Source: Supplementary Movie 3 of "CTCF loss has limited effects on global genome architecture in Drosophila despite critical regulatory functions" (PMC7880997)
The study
The authors genetically remove CTCF from Drosophila and examine genome folding, gene expression and fly viability. To find the tissue in which to study CTCF, they remove it from, or restore it to, neural stem cells, neurons or muscles.

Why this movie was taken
It belongs to the tissue-specific restoration experiments. The flies are CTCF0 mutants, lacking both maternally supplied and zygotic CTCF, that carry a UAS-CTCF transgene switched on by worniu-Gal4, a driver active in neural stem cells (neuroblasts). Companion movies show CTCF knock-out adults and adults with CTCF removed from neural stem cells. This is a single greyscale view of several adult flies, with no fluorescent marker. The paper does not describe the filming set-up, the age of the flies or any wild-type control movie. The printed clock (bottom left) runs from 0 to 30.467 s over 81 frames, about 0.38 s apart if evenly spaced. Scale bar (bottom right) 1 mm.

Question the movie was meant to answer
How do adult flies of this genotype behave, in particular how do they move their bodies, legs and wings?

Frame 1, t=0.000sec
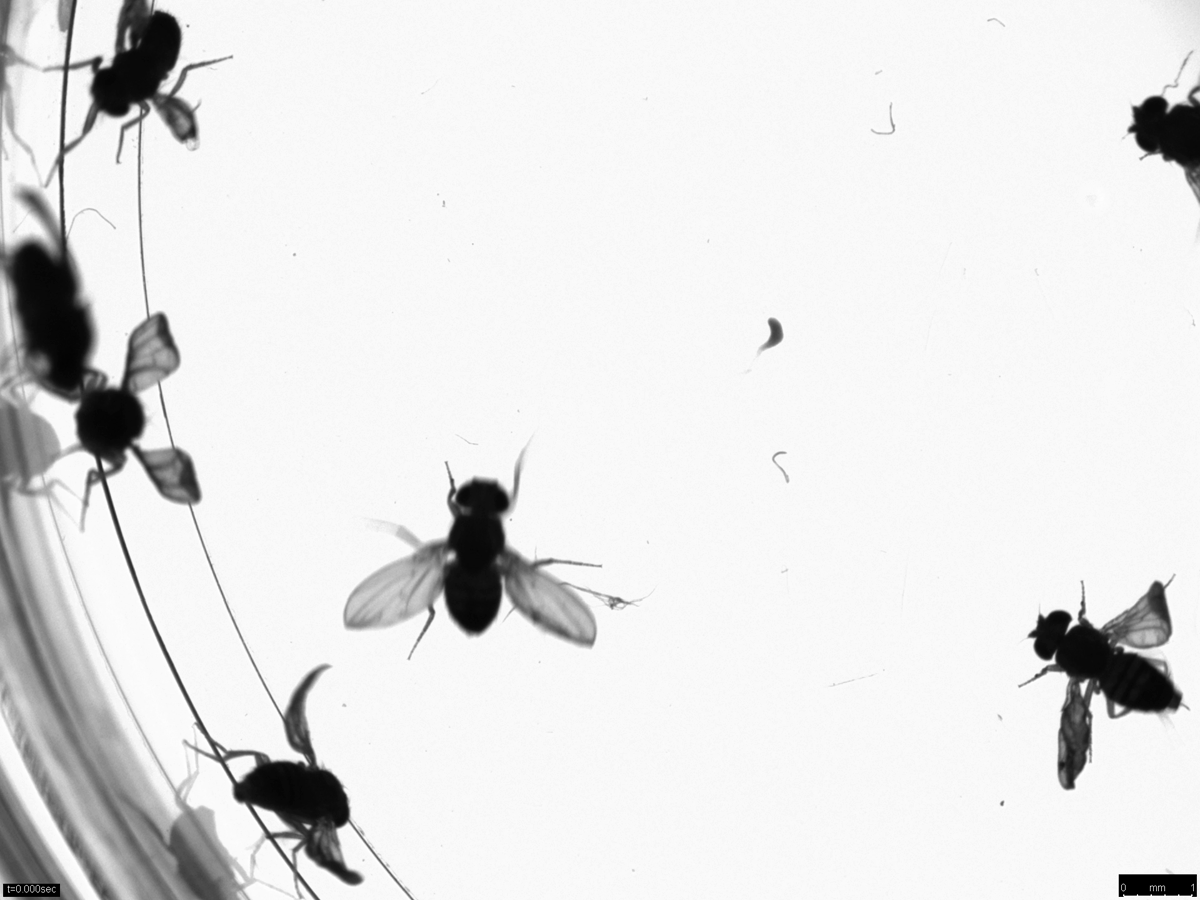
These are adult flies that lack CTCF in most tissues but should have regained it in neuroblasts, the stem cells whose divisions produce the neurons and glia of the brain and ventral nerve cord. In a normal fly, brain circuits start and steer walking, ventral nerve cord circuits pattern the leg and wing rhythms, and motor neurons drive the muscles while leg sensory neurons report load and position. CTCF made in neuroblasts may persist for a time in their newborn neurons, whereas muscle should remain without it. The movie therefore asks what behaviour a nervous system built from CTCF-supplied stem cells can support.

The animals have already left the pupal case. In earlier work, flies without maternal and zygotic CTCF reached the pharate adult stage but failed to emerge (PMC6116963), so these have passed the step that stops unrescued mutants. About seven are in view, several by the dish wall, and those whose posture is clear have their legs spread. The central fly has broad, flat wings but holds them out from the body instead of folding them over the abdomen; two of its legs are smeared, probably because they moved during the exposure. Several others have creased, folded or curled wings, suggesting incomplete expansion. Expansion after eclosion needs bursicon released by neurons (PMC2942807) as well as muscle-driven blood pressure, so a neural fault is possible, but young age or damage could also explain it. Walking and coordination cannot be judged yet.

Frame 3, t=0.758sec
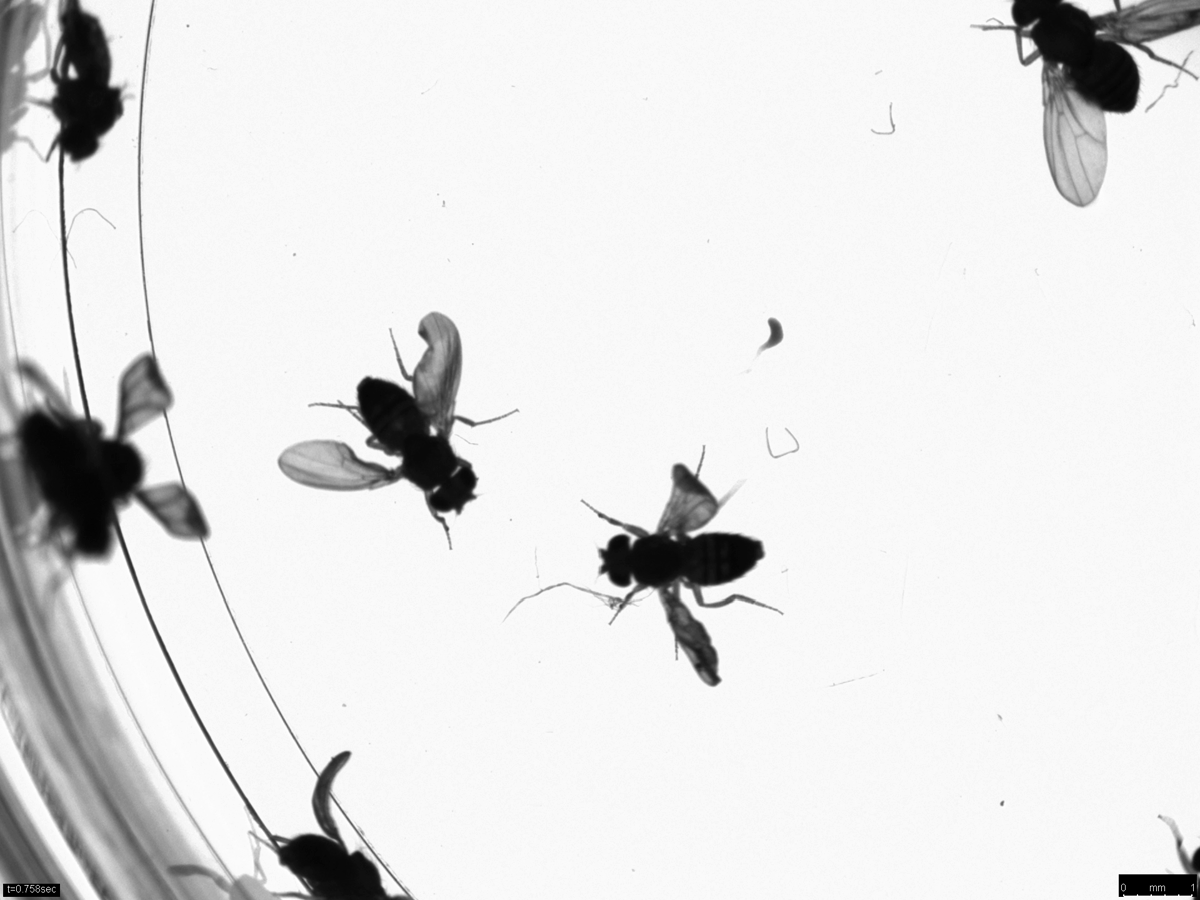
The flies can walk forward quickly and steer, so descending commands from the brain, ventral nerve cord leg circuits and leg muscles are working together. The crumpled-wing fly travels about 6 mm head first in 0.76 s, roughly 8 mm/s, staying upright on changing leg positions. The broad-winged central fly appears to walk away even faster and leave the view, which fits its smeared legs earlier. Another fly, newly arrived, advances and turns. Steps are too sparsely sampled to test inter-leg coordination. Leg muscle, expected to lack CTCF, evidently still generates effective force.

Walkers still hold their wings out, even well-expanded ones, so incomplete expansion alone cannot explain this posture; wing motor control or hinge mechanics may be involved. The newcomer has one nearly flat wing and one bent wing. Because bursicon circulates to both wings, this asymmetry points toward local folding or damage in that animal. Without a control, normal gait cannot be claimed.

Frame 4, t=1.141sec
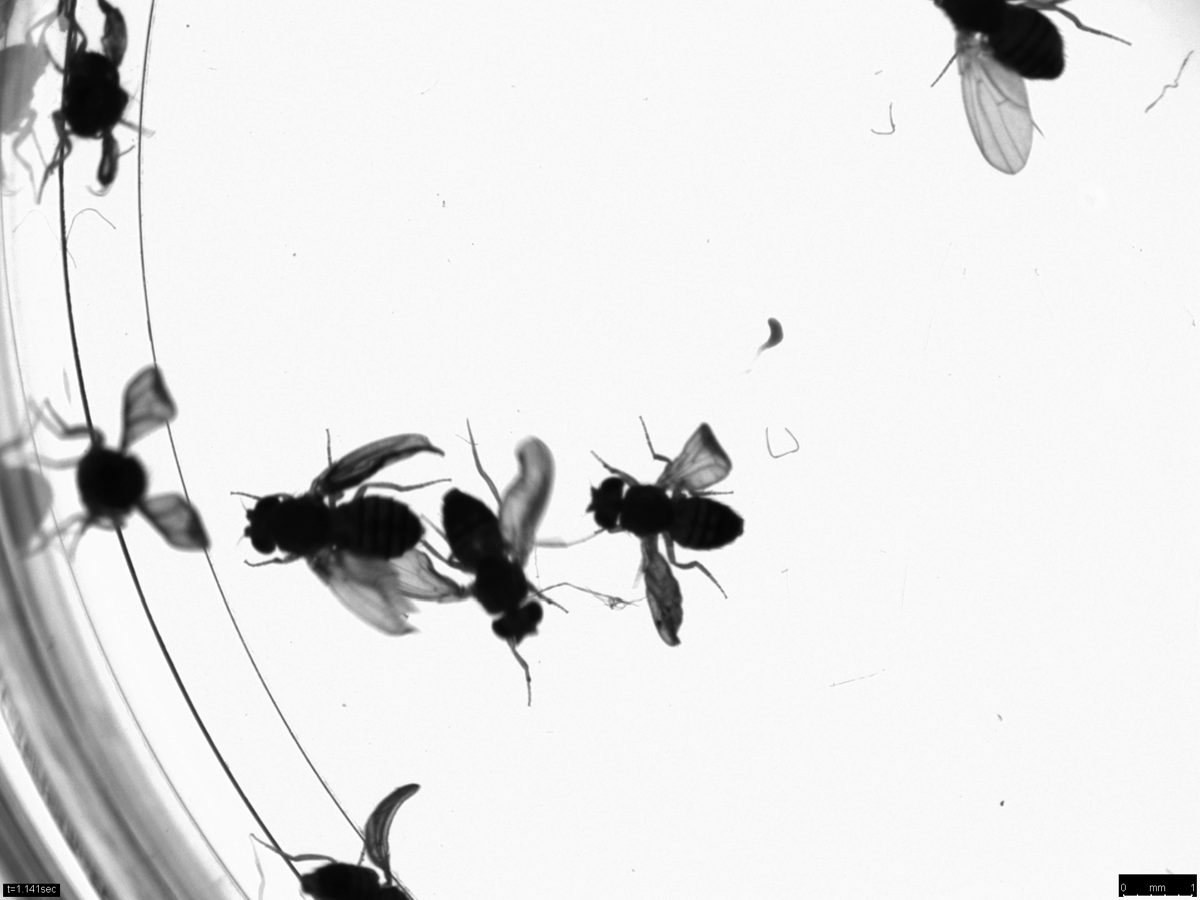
The flies slow, sidestep and turn as they come close together, so their leg circuits are doing more than driving straight forward runs. The crumpled-wing fly, which had been running head first, now shifts about 0.7 mm, mostly sideways, and rotates slightly, with its legs repositioned and its body upright. Its smeared foreleg reaches toward the fly with one bent wing, which advances about 2 mm (5 mm/s). Foreleg touch or vision could be prompting the sidestep, but contact is not clear.

Another fly now stands beside them, although nothing was there 0.38 s earlier. It may have run in, jumped or dropped from above; sustained flight cannot be inferred. One of its wings is folded and the other broad but frayed and blurred, again unequal within one animal. The blur could be wing movement, but no beating can be resolved. The wall fly also reorients, keeping its folded wings out.

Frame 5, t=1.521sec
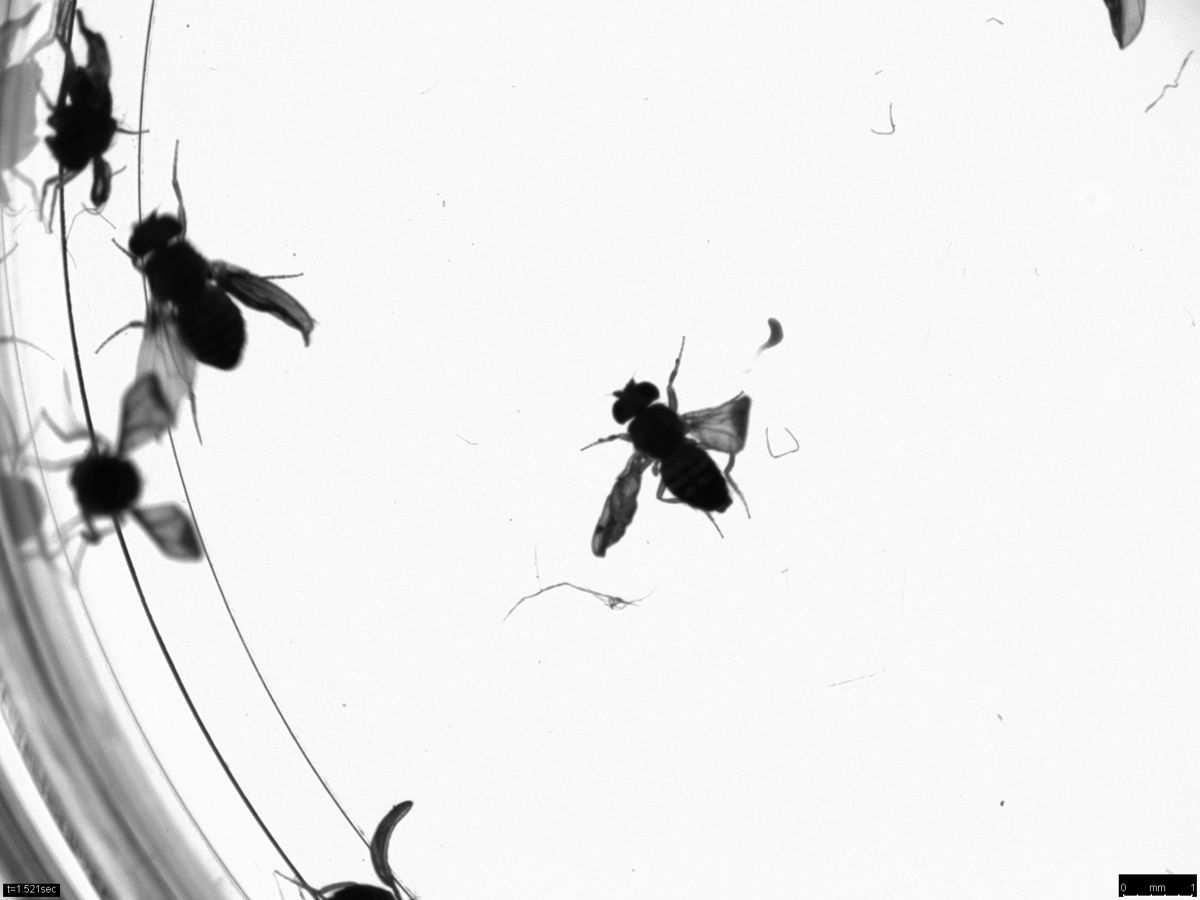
The cluster breaks up within 0.38 s, showing that these flies can move from close-range manoeuvring to rapid dispersal. The fly with the frayed wing covers about 4 mm (roughly 10 mm/s) while turning about 55°, and ends upright at the wall. The crumpled-wing fly pivots about 40° but shifts only about 1 mm. Turns like these usually need unequal strides on the two sides, so descending steering signals are probably reshaping leg output separately in each animal. Mutual touch or sight could have triggered the scatter, but no trigger is visible.

The third fly has vanished. Leaving by the edge it faced would need over 5 mm, at least 14 mm/s, so it ran very fast or jumped. A jump would require working thoracic jump muscles, but none was captured.

The broad wing keeps its ragged margin, which favours physical damage over motion blur as the cause of the fraying. Both remaining flies still hold their wings out, with no resolvable beating, even during this movement.

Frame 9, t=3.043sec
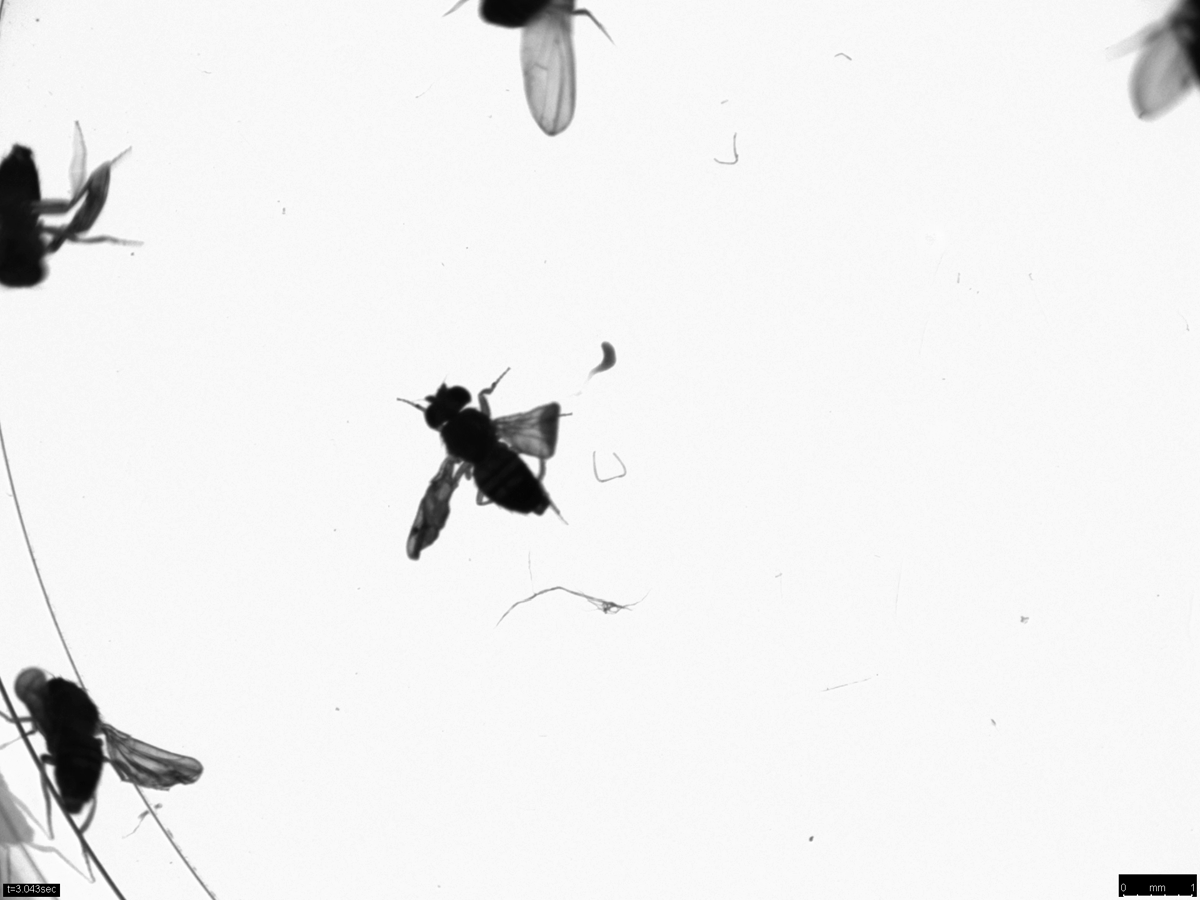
The flies now act independently: the crumpled-wing fly settles into standing while others run past it. Its apparent displacement is the dish being moved. Relative to marks on the dish, it creeps only about 0.4 mm, mostly at the start, then holds its body upright and level. Standing is probably active here, with ventral nerve cord circuits holding leg muscle tone using load and position feedback.

A fly with one flat and one bent wing comes within about 1.5 mm, head toward it, and is gone 0.38 s later. A similar fly, possibly the same one, then crosses nearby. Neither evokes a visible turn, so proximity alone does not reliably trigger the avoidance suggested earlier.

The frayed-wing fly runs off at roughly 5 mm/s. Its torn wing edge is now sharp, strengthening the case for damage, and its other wing keeps nearly the same angle to the body, so wing posture seems not to change with walking. No beating or flight is seen.

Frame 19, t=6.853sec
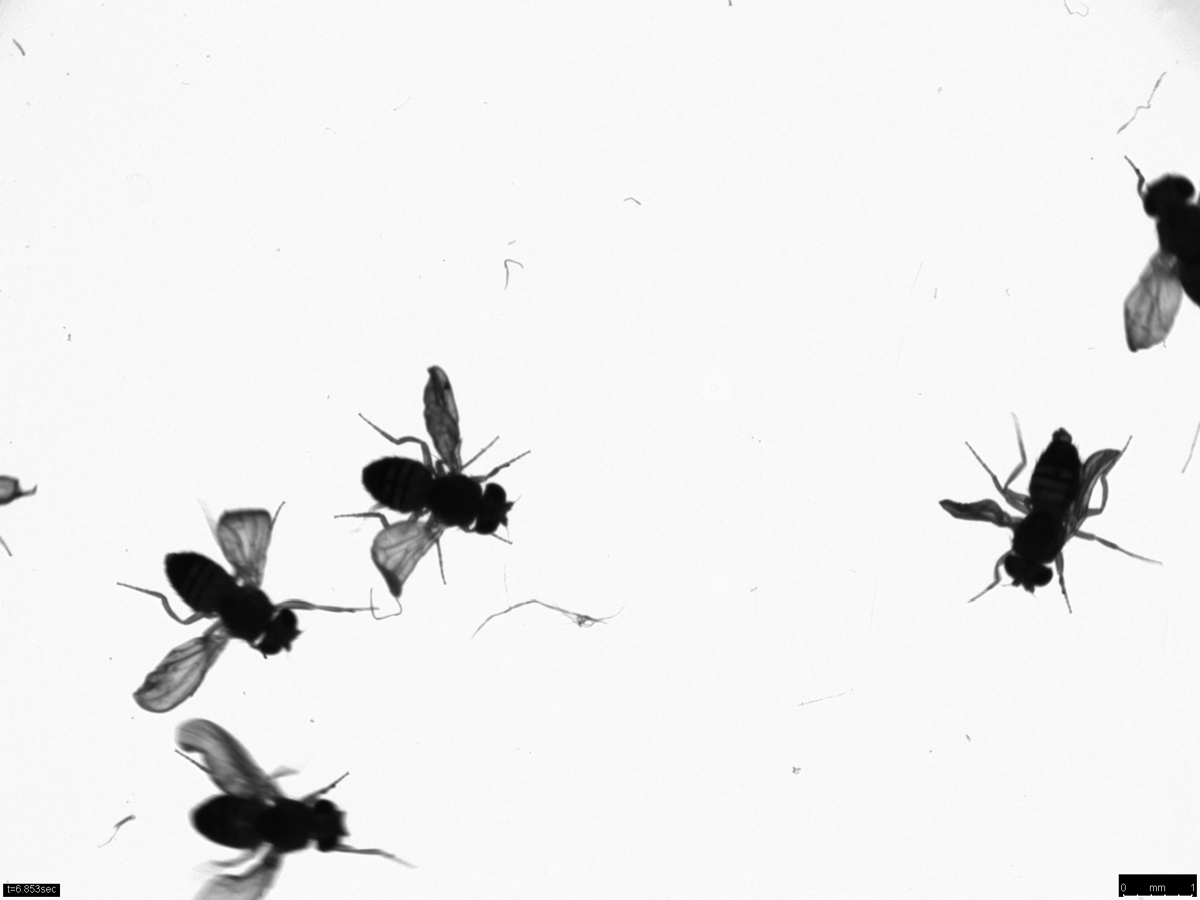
The standing fly resumes walking, so its earlier pause was a reversible state rather than motor failure. The crumpled-wing fly stands on until about 4.2 s, then pivots left by roughly 40° with a 0.7 mm step and swings straight back. It goes on turning right past its old heading, about 180° in all from 4.57 to 6.85 s, moving about 2 mm between 4.95 and 5.7 s. It stays upright on spread legs, so leg circuits can reverse a turn within 0.4 s and then sustain a long one-sided one. The first pivot comes as the dish stops moving, and a neighbour later runs close by, but neither is a proven trigger.

A broad-winged fly runs just over 5 mm in 0.38 s, about 14 mm/s. A similar fly, possibly the same one, later covers about 10 mm along its heading, roughly 26 mm/s. Wild-type flies average 7-45 mm/s in straight walks (PMC3545443), so a fast run suffices, though a hop is possible. Another is wholly out of focus, so it was at another height, perhaps on a lid or in mid-jump.

The crumpled wing stays near 60° from the body axis through the turn, consistent with it being carried passively. No fly lays both wings back over the abdomen, and no beating is resolved.

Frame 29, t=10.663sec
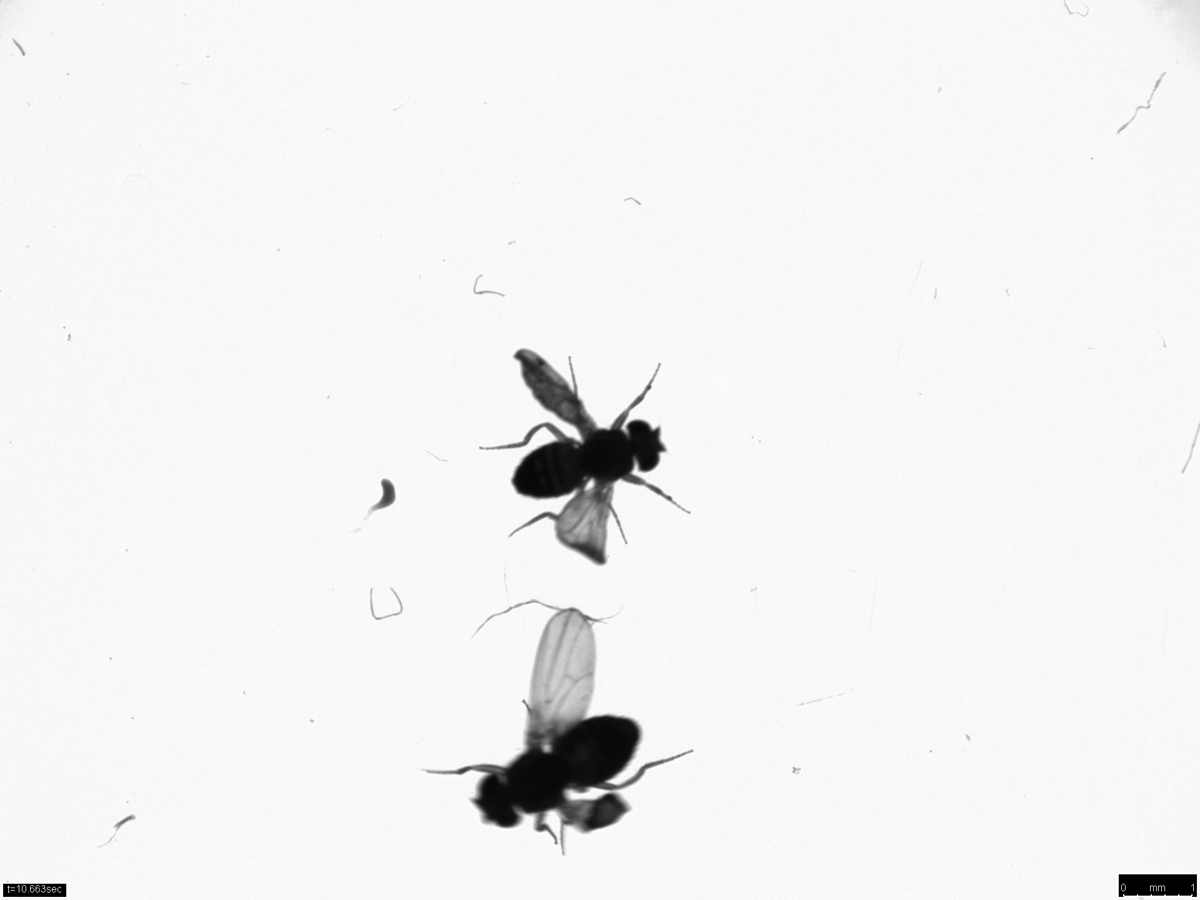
The flies alternate short walks with pauses, so their nervous systems can start and stop leg output repeatedly. One with a flat and a bent wing walks across the central fly's front (about 6 mm/s), turning left about 80° so that its bent wing nearly touches the other's foreleg. The central fly only shuffles, so even this close pass triggers no escape. The walker then stands for about a second, once with its hind legs drawn out behind the abdomen, possibly grooming, before leaving. The central fly advances about 2 mm in short bouts.

In the last 0.38 s another flat-and-folded-winged fly, which had been facing the central fly, appears about 7 mm away on its far side (at least 19 mm/s), turned right by roughly 80°. The straight line between its two positions crosses the central fly, so it ran around, climbed over or hopped across; none of these was captured. The central fly shifts only about 0.7 mm meanwhile, so it was not driven far.

Another fly, running at about 15 mm/s, carries its flat wing back along the abdomen, so at least one wing hinge seems able to retract, although body tilt could exaggerate this.

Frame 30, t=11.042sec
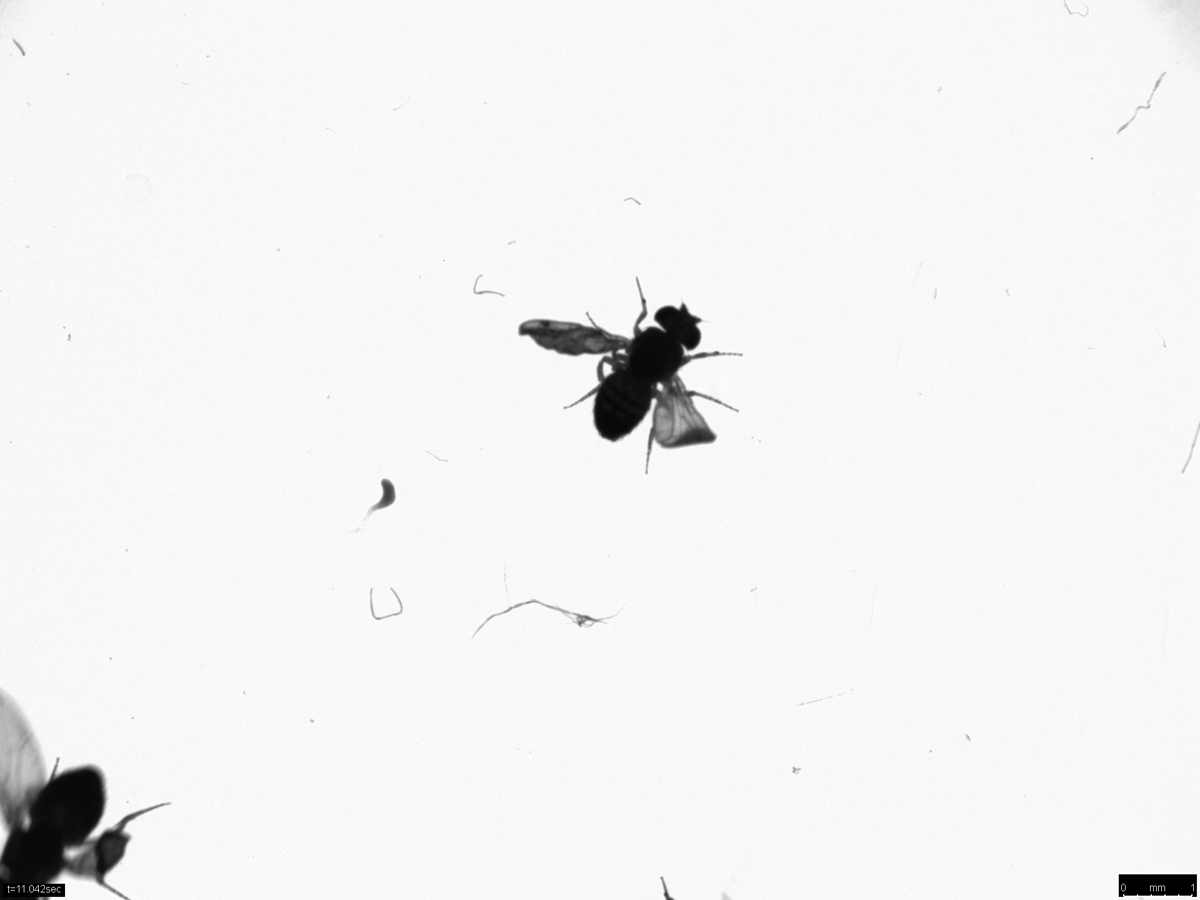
The flies separate, each combining forward drive with steering, while neither changes its wing posture. The central fly leaves its pause and walks about 1.5 mm (4 mm/s), curving roughly 40° toward its crumpled-wing side. Its hind leg on the inside of the turn is sharply flexed while the opposite one reaches back, as expected if the two sides of the ventral nerve cord are driving different strides, though one frame cannot establish step timing.

The other fly, which keeps its flat and folded wings on the same sides as before, covers about 7 mm (19 mm/s) in the opposite direction, turning about 25°. That suggests a sprint, though a hop is possible. Their wing tips had come within 1 mm, although their bodies stayed over 3 mm apart, so one may have disturbed the other, but the order is unresolved.

The crumpled wing stays near 60° from the body axis and the runner's flat wing near 50°. Leg and wing output therefore look uncoupled here: fast locomotion brings neither folding nor visible beating.

